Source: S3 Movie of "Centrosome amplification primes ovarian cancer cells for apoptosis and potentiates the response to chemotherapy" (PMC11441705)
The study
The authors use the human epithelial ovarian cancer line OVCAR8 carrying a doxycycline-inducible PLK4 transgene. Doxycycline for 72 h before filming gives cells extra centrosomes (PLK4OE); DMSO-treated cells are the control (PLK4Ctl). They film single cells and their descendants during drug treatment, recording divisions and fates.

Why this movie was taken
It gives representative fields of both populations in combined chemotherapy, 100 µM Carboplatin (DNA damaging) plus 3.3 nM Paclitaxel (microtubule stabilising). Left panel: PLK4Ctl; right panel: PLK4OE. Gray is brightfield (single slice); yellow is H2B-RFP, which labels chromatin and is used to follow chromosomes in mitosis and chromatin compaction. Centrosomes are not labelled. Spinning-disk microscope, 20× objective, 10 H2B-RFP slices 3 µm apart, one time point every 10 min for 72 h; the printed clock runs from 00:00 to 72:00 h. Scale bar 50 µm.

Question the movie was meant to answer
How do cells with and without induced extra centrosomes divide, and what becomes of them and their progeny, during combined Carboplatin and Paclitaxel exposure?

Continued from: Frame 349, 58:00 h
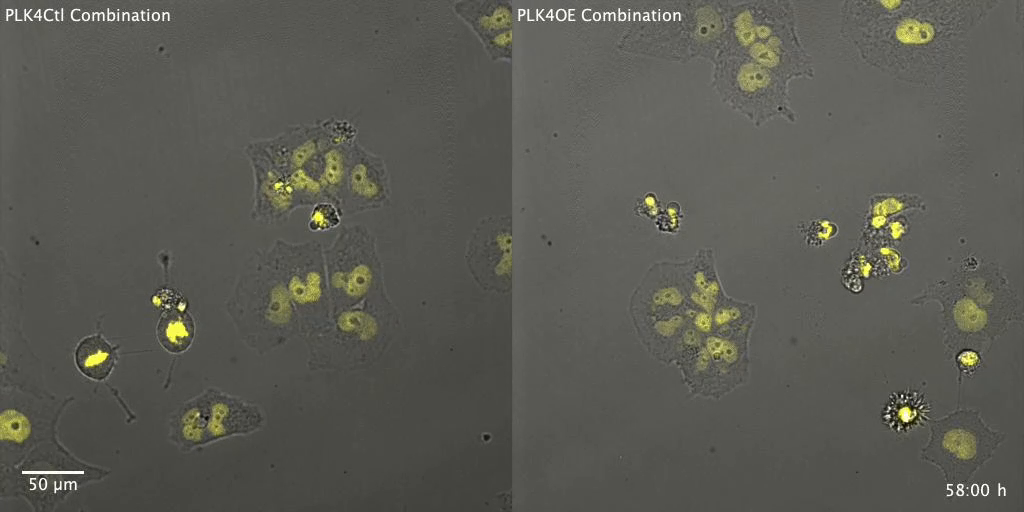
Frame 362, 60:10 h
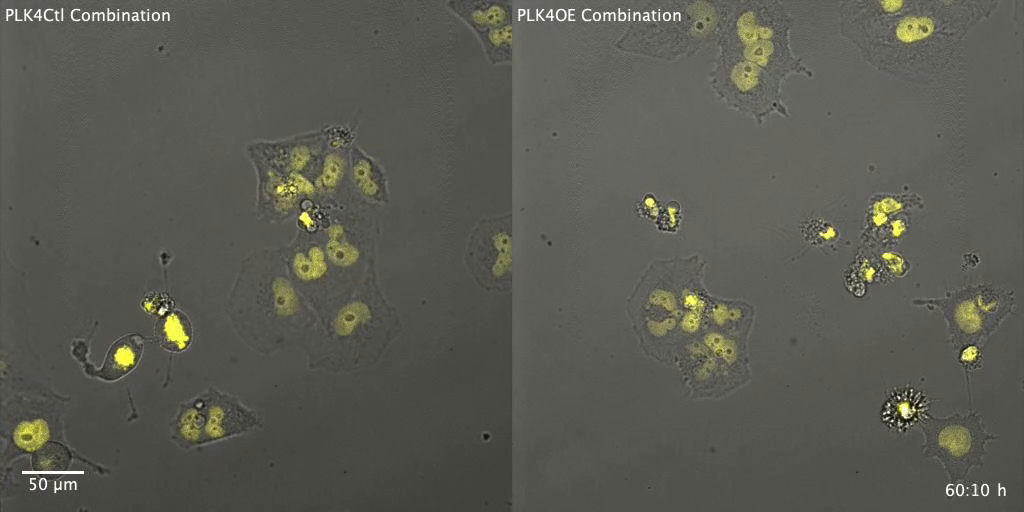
Both cells of the control pair are held in mitosis without segregating their chromosomes. The first has been condensed for about five hours, and its H2B-RFP stays a broad, ragged mass that never splits, so unsatisfied attachments are probably keeping the spindle checkpoint active. Paclitaxel is a plausible cause. Its partner keeps a compact plate until about 58:20 h. The plate then turns and becomes a rounder mass, while the cell loses its round shape from 59:00 h and stretches into a tailed body. With no anaphase and chromatin still compact, this could be early slippage, prolonged-arrest stress or mechanical pulling.

In PLK4OE cells, a nucleus in the central outline brightens from 60:00 h, either entering mitosis or beginning to die. Over the spread cell on the right, a faint lobed nucleus unchanged at 59:20 h collapses by 59:30 h into a crescent within a small granular body, while the main nucleus stays intact. This fits abrupt interphase death of a separate cell, probably the small survivor that earlier lay beside the corpse and was then overlapped by its neighbour. The possible survivor among the clumps looks granular and does not respread, so it has probably died.

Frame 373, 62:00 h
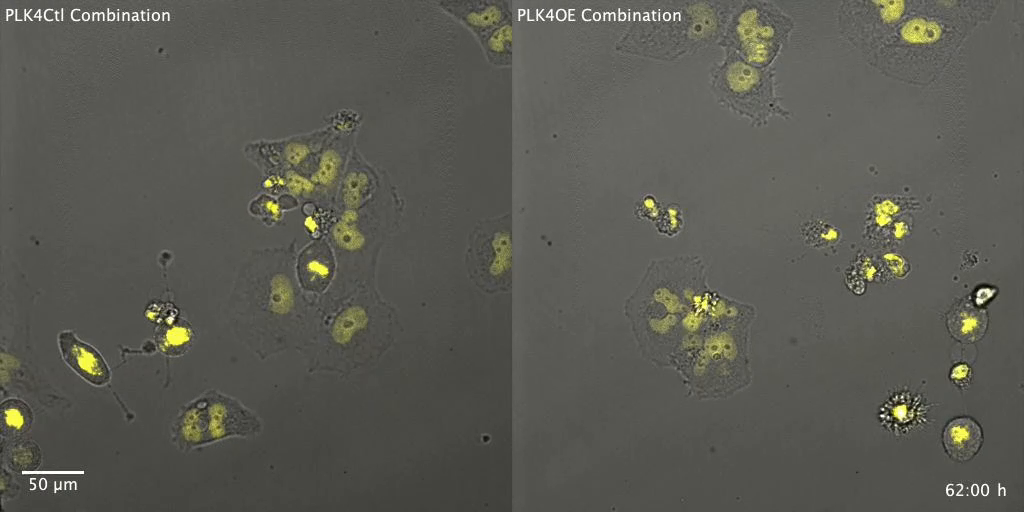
Several cells enter mitosis within about an hour, in both populations, so 60 hours of drug has not stopped the survivors cycling. In PLK4OE, the spread mononucleate cell condenses its chromatin at 60:50 h, rounds by 61:00 h and forms an irregular plate that is broader and ragged by 62:00 h. The cell above it condenses by 61:40 h and rounds, shedding the crescent-bearing corpse that lay over it as a refractile body at 61:50 h. In the upper group, the middle of three nuclei condenses from 61:10 h in a compartment that rounds while the others stay in interphase, so it belongs to a separate cell. In the control, a cell at the lower edge of the field condenses by 60:50 h and rounds, and one with a lobed nucleus forms a plate by 62:00 h.

The control pair remains condensed without anaphase, now about seven and five hours. The tailed partner's persistent compaction argues against completed slippage.

The brightened PLK4OE nucleus in the central outline becomes fragmented and granular without rounding, favouring apoptosis. Beside an older control corpse, a cell with faint nuclei contracts at 60:20 h and is a blebbed body with one dense clump by 60:40 h, another interphase death.

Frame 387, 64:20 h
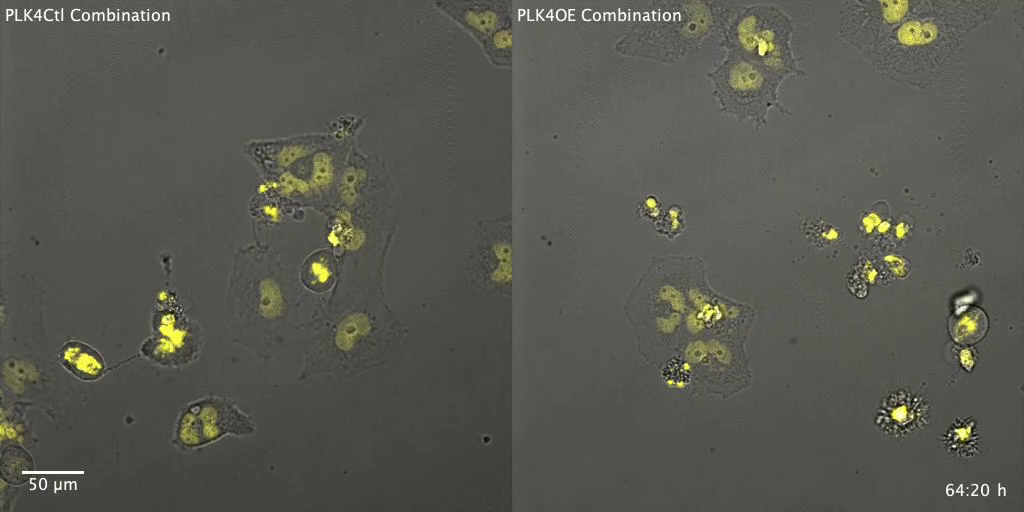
A control cell finally leaves its long mitotic delay, about nine hours after condensing. Its H2B-RFP is one ragged mass until 63:30 h; by 64:00 h the cell has pinched into two or three bodies holding branched chromatin. By 64:20 h these bodies are merging and flattening with the masses still joined. This fits multipolar or bridged segregation followed by cytokinetic failure, though poles are unseen. Its partner retracts its tail, its chromatin in two or three parallel bands by 64:00 h, either early segregation or misaligned chromosomes; either argues against completed slippage. The bright lower-edge control cell exits after about three hours: it bulges apart at 63:40 to 64:00 h and respreads with several small nuclei by 64:20 h. The central control cell keeps a rotating plate for about two hours.

In PLK4OE, the mononucleate cell dies in mitosis: it blebs by 62:50 h around unsegregated chromatin, two hours after condensing. The mitotic cell above stays arrested. The upper cell, condensed since 61:10 h, pinches into two refractile parts at 63:20 h; one chromatin mass stays a dense clump while the rest decondenses into faint small nuclei by 64:00 h. This fits unequal segregation with one product probably dying. In the central outline, one nucleus breaks into two bright pieces from 62:30 h and its compartment is blebbing by 63:10 h, fitting interphase apoptosis.

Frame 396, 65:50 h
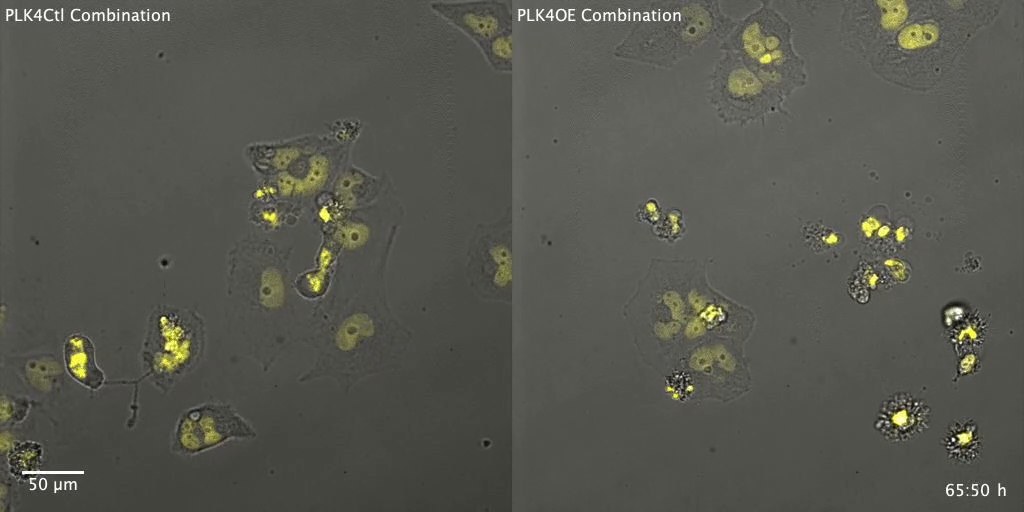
Control cells escape mitotic delay through defective divisions. The central cell, about four hours after forming a plate, loses that plate as its chromatin spreads into an open, irregular mass at 65:20 to 65:40 h. By 65:50 h it has abruptly pinched into two bodies with H2B-RFP stretched through the neck, so the furrow is closing on unseparated or lagging chromatin, and cytokinesis may yet fail. The long-arrested cell now spreads as one cell with its chromatin broken into many small lumps. That supports mitotic exit with failed cytokinesis, leaving it multi- or micronucleated. Its partner, nearly nine hours condensed, stretches a tail but still shows compact chromatin, so its exit is unresolved.

In PLK4OE, the remaining right-hand mitotic cell dies by 64:40 h. It shrinks and blebs around clumped chromatin about three hours after condensing, without visible anaphase. A second control cell at the field's lower edge, round for over five hours with only diffuse, faint H2B-RFP, blebs by 65:40 h; without a visible chromosome mass, death in mitosis cannot be told from death after detachment.

The products of the upper PLK4OE division persist: the dense clump stays compact beside small faint nuclei, while the neighbouring nuclei remain intact.

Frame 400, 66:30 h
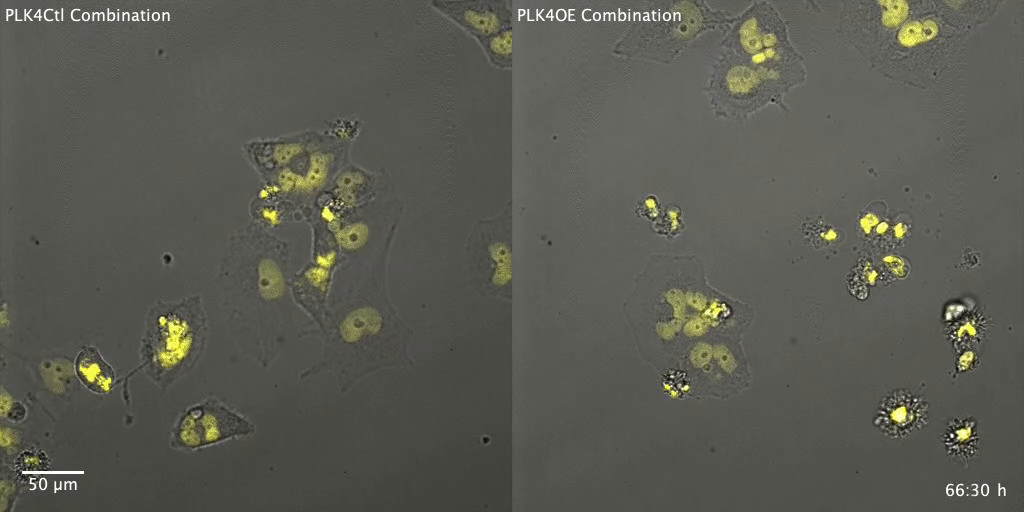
The central control cell is leaving mitosis as two respreading bodies, although its chromosomes may not be fully separated. At 66:00 h a tight constriction lies between two H2B-RFP masses, so much of the chromatin has cleared the furrow. From 66:10 h both bodies flatten and elongate, while the masses stay pressed together at the junction and begin to look more diffuse. A chromatin bridge or incomplete cytokinesis could hold them there, so later refusion remains possible.

The tailed control cell is still condensed after about nine and a half hours. At 66:00 h it has a large central mass with smaller masses toward both ends, but these regroup by 66:20 h. This favours a plate with unaligned chromosomes near the poles over anaphase, and weakens the early-segregation reading of its bands at 64:00 h. Its former partner stays spread as one cell with lumpy, still bright chromatin, supporting failed cytokinesis.

No PLK4OE cell newly divides or dies; the survivors keep intact interphase nuclei.

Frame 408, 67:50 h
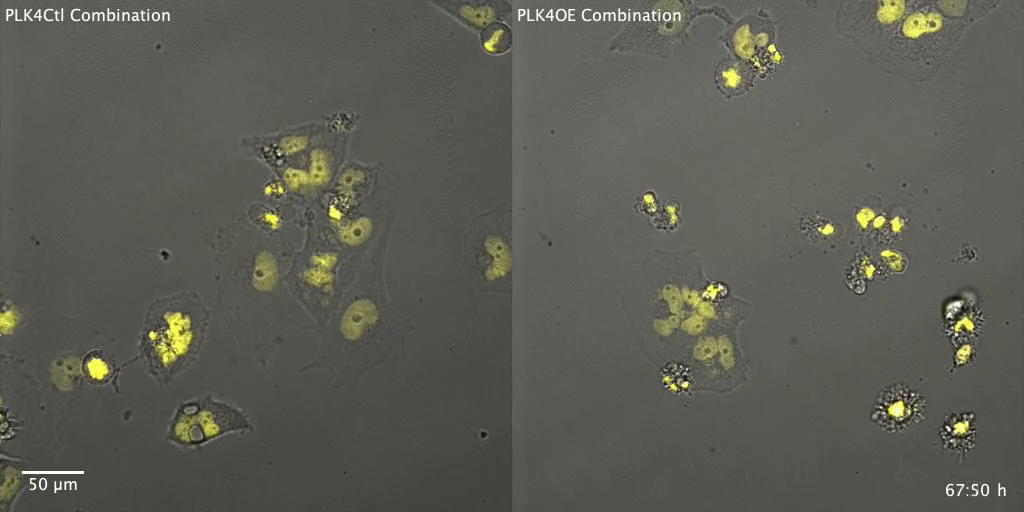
One upper PLK4OE cell dies just before its neighbour enters an abnormal mitosis. The faint small nuclei formed by the division at 63:20 h contract at 66:40 h, and by 67:00 h that cell is a granular, blebbed body beside its dense clump, a death about three hours after unequal mitotic exit. The lower nucleus then condenses from 67:00 h as its cytoplasm retracts, and H2B-RFP forms a multi-armed figure by 67:40 h. Extra poles would explain the arms, with paclitaxel contributing, but the spindle is unseen. The nucleus above stays in interphase, which favours separate cells.

The tailed control cell remains in mitosis, almost eleven hours after condensing. Its chromatin is strung out in three masses at 67:10 h but is one compact mass by 67:20 h as the cell rounds, further evidence against anaphase. A control cell at the upper edge rounds up and holds a compact plate from about 67:10 h without segregating.

The two masses of the central control cell become dimmer within one apparent spread outline, so they are probably decondensing after failed cytokinesis. The previously arrested cell's chromatin resolves into rounded lobes, consistent with micronucleated survival.

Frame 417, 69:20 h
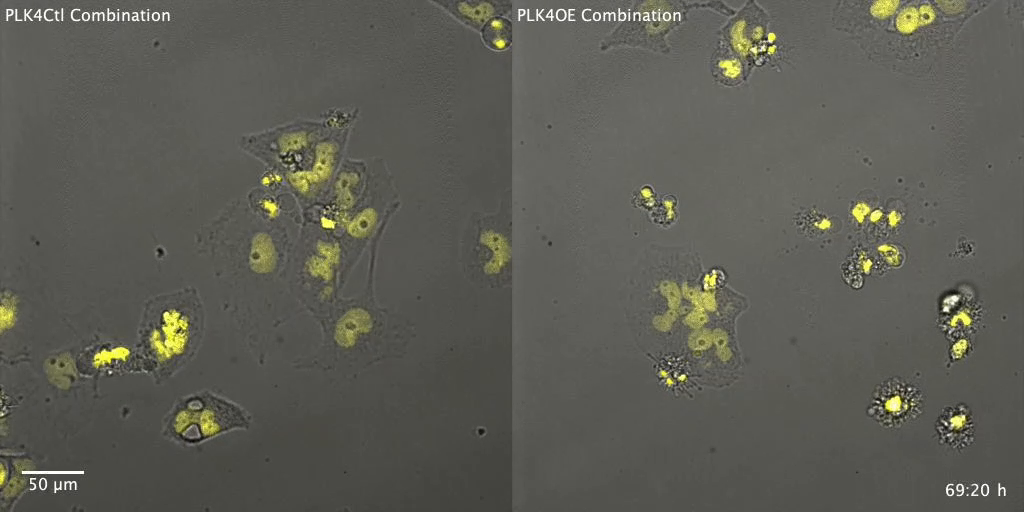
The upper PLK4OE cell remains in mitosis, over two hours after condensing, without segregating its chromosomes. Its H2B-RFP stays a compact, multi-armed mass whose lobes shift from frame to frame, and the cell keeps its rounded edge through 69:20 h. Chromosomes pulled toward surplus poles would keep the checkpoint unsatisfied, and paclitaxel could contribute, but poles are unseen. Its neighbour's nucleus stays in interphase beside the blebbed corpse.

The tailed control cell stays condensed for over twelve hours. Its chromosomes lie in separate masses at 68:00 h yet regroup by 68:20 h, again arguing against anaphase. It remains round until 69:00 h, then from 69:10 h abruptly becomes an elongated, granular body with ragged, compact chromatin. Slippage, early mitotic death or another stretching episode remain possible.

The control cell at the upper edge, in mitosis for over two hours, holds two chromatin masses at opposite ends of its rounded body from 68:30 h: either anaphase without a furrow, or unaligned chromosomes. The central control cell's chromatin is now a dim, lobed nuclear cluster within one outline, strengthening the case for failed cytokinesis.

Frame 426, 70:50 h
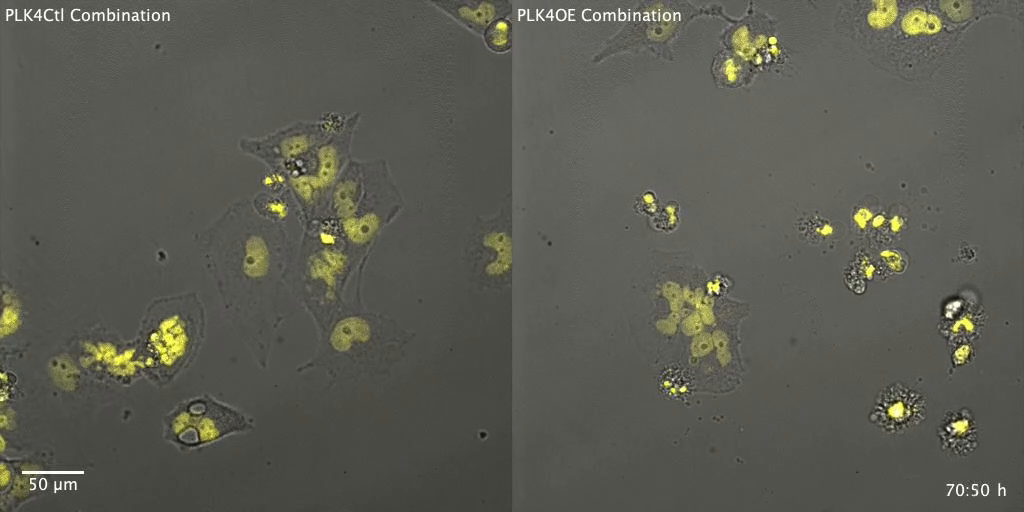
The tailed control cell finally leaves mitosis, more than twelve and a half hours after condensing, and does so without forming two separate daughters. By 69:40 h its H2B-RFP has split into uneven masses, one inside a small rounded body that looks like a transient furrow product. That body is no longer separate by about 70:00 h, and the cell then flattens while its chromatin spreads into many lumps. Multipolar or bridged segregation with failed cytokinesis fits best; slippage is possible, and the respreading argues against the early mitotic death considered at 69:20 h. Its former partner ended the same way, and both now hold bright, lobulated chromatin, probably as micronuclei still decondensing.

The control cell at the upper edge remains in mitosis: its two chromatin masses draw back together from 70:20 h, favouring unaligned chromosomes over anaphase.

The upper PLK4OE cell also stays in mitosis, round with irregular, compact chromatin more than three and a half hours after condensing. No new death is evident in either population.

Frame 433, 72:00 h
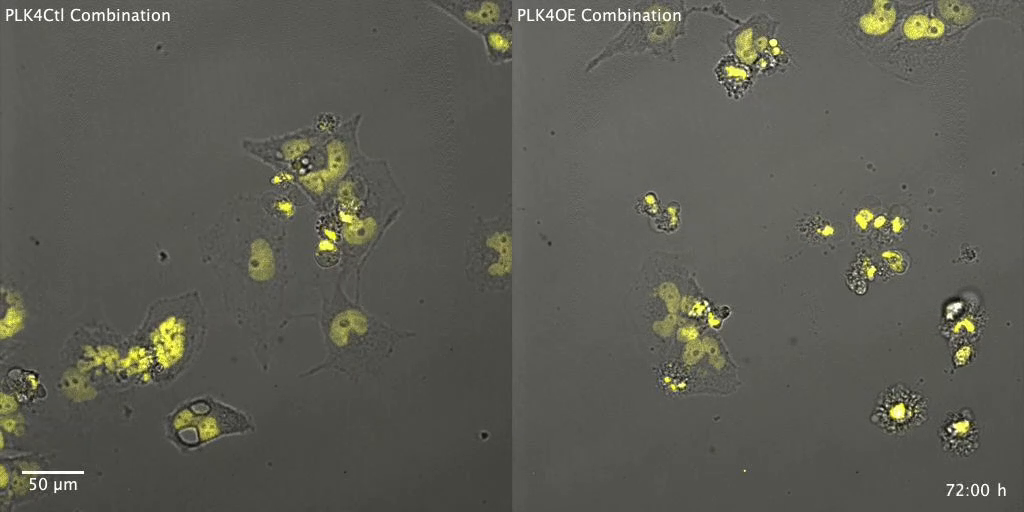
Three cells die in the last 70 minutes, by routes already seen in both populations. In the upper PLK4OE cell, chromosomes never visibly separate into daughters: it stays round until 71:40 h, then blebs around tightly packed H2B-RFP by 71:50 h, nearly five hours after condensing. Mitotic death fits best. In the central PLK4OE outline, a nucleus brightens at 71:10 h and collapses into clumps within about half an hour without rounding, while neighbouring nuclei stay intact, fitting interphase apoptosis of one overlapping cell.

The control cell with the dim, lobed nuclear cluster, apparently the central cell whose cytokinesis failed, contracts at 71:20 h and is blebbing and fragmented by 71:40 h. Defective mitotic exit therefore only delayed its death, by about six hours; missegregation and DNA damage could both contribute.

The two long-arrested control cells remain attached with lumpy chromatin. The upper-edge control cell loses its round shape without clear daughters, so slippage is possible. At 72 h, this PLK4OE field holds more corpses, but multinucleate survivors persist in both.

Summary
H2B-RFP shows how these cancer cells handle chromosomes while carboplatin damages DNA and paclitaxel stabilises microtubules. Both populations keep entering mitosis for most of the 72 h, yet nuclei barely increase, whereas the untreated fields of the same study fill with cells. Early mitoses are mostly short. Some are bipolar, as in PLK4OE at 04:10, 05:10 and 06:30 h and control at 11:30 and 28:00 h; others look tripolar, as in PLK4OE at 09:50, 13:30 and 44:10 h. The halves round apart but usually lie in one outline within an hour. Failed cytokinesis probably explains many multinucleate cells, and some cycle again. In several outlines, however, one part dies while the other lives on, so some sisters had separated and merely overlapped. Late mitoses often last longer, two control cells staying condensed about nine and over twelve hours.

Death follows two visible routes. Cells collapse directly from interphase, from 21:20 h in PLK4OE and 29:00 h in control. Others die in mitosis, most clearly PLK4OE cells from 56:10 h. At 72:00 h, multinucleate survivors persist in both fields.

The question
The movie answers partly. Cells in both populations divide abnormally, so induced extra centrosomes are not required for missegregation under this combination: a control cell segregates unequally at 41:40 h. PLK4OE cells give the clearest tripolar events and begin dying earlier; their field holds more corpses at 65:50 and 72:00 h. PLK4OE death follows interphase collapse (21:20, 25:00, 42:20 and 51:20 h) or mitosis without segregation (56:10, 62:50, 64:40 and 71:50 h). Control cells more often survive defective exit (64:20 and 70:50 h), although one dies about six hours afterwards. Few cells, overlapping outlines and unlabelled centrosomes prevent comparing rates or proving that extra poles cause death.

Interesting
1. Mitotic duration did not by itself predict death. Two control cells survived nine to twelve hours condensed, whereas four PLK4OE cells died within about two to five. Extra centrosomes might lower the apoptotic threshold. The timing is clear, but the difference between populations is uncertain with so few cells. Many tracked mitoses, BH3 profiling and MCL1 or BCL-XL inhibition would test it.

2. Products of one division often die hours apart. The control sisters from 16:50 h die at 29:00 and 32:10 h, and parts of the PLK4OE outlines formed at 08:50 and 10:20 h die while a faint nucleus survives for many more hours. Unequal chromosome inheritance could set each sister's fate. The separate deaths are clear, the cause only possible. A membrane marker to prove separation and chromosome counts per daughter would test it.

3. Large, clear, vacuole-like bodies press against nuclei in several cells. In a PLK4OE cell they appear by about 11:00 h and are gone before it enters mitosis at 28:00 h, and the control cell carrying them at 72:00 h had contained one before dividing at 28:00 h. They therefore need not lead promptly to death. They could be swollen endolysosomes, macropinosomes or engulfed remains. Dextran uptake and LAMP1 labelling would distinguish these.

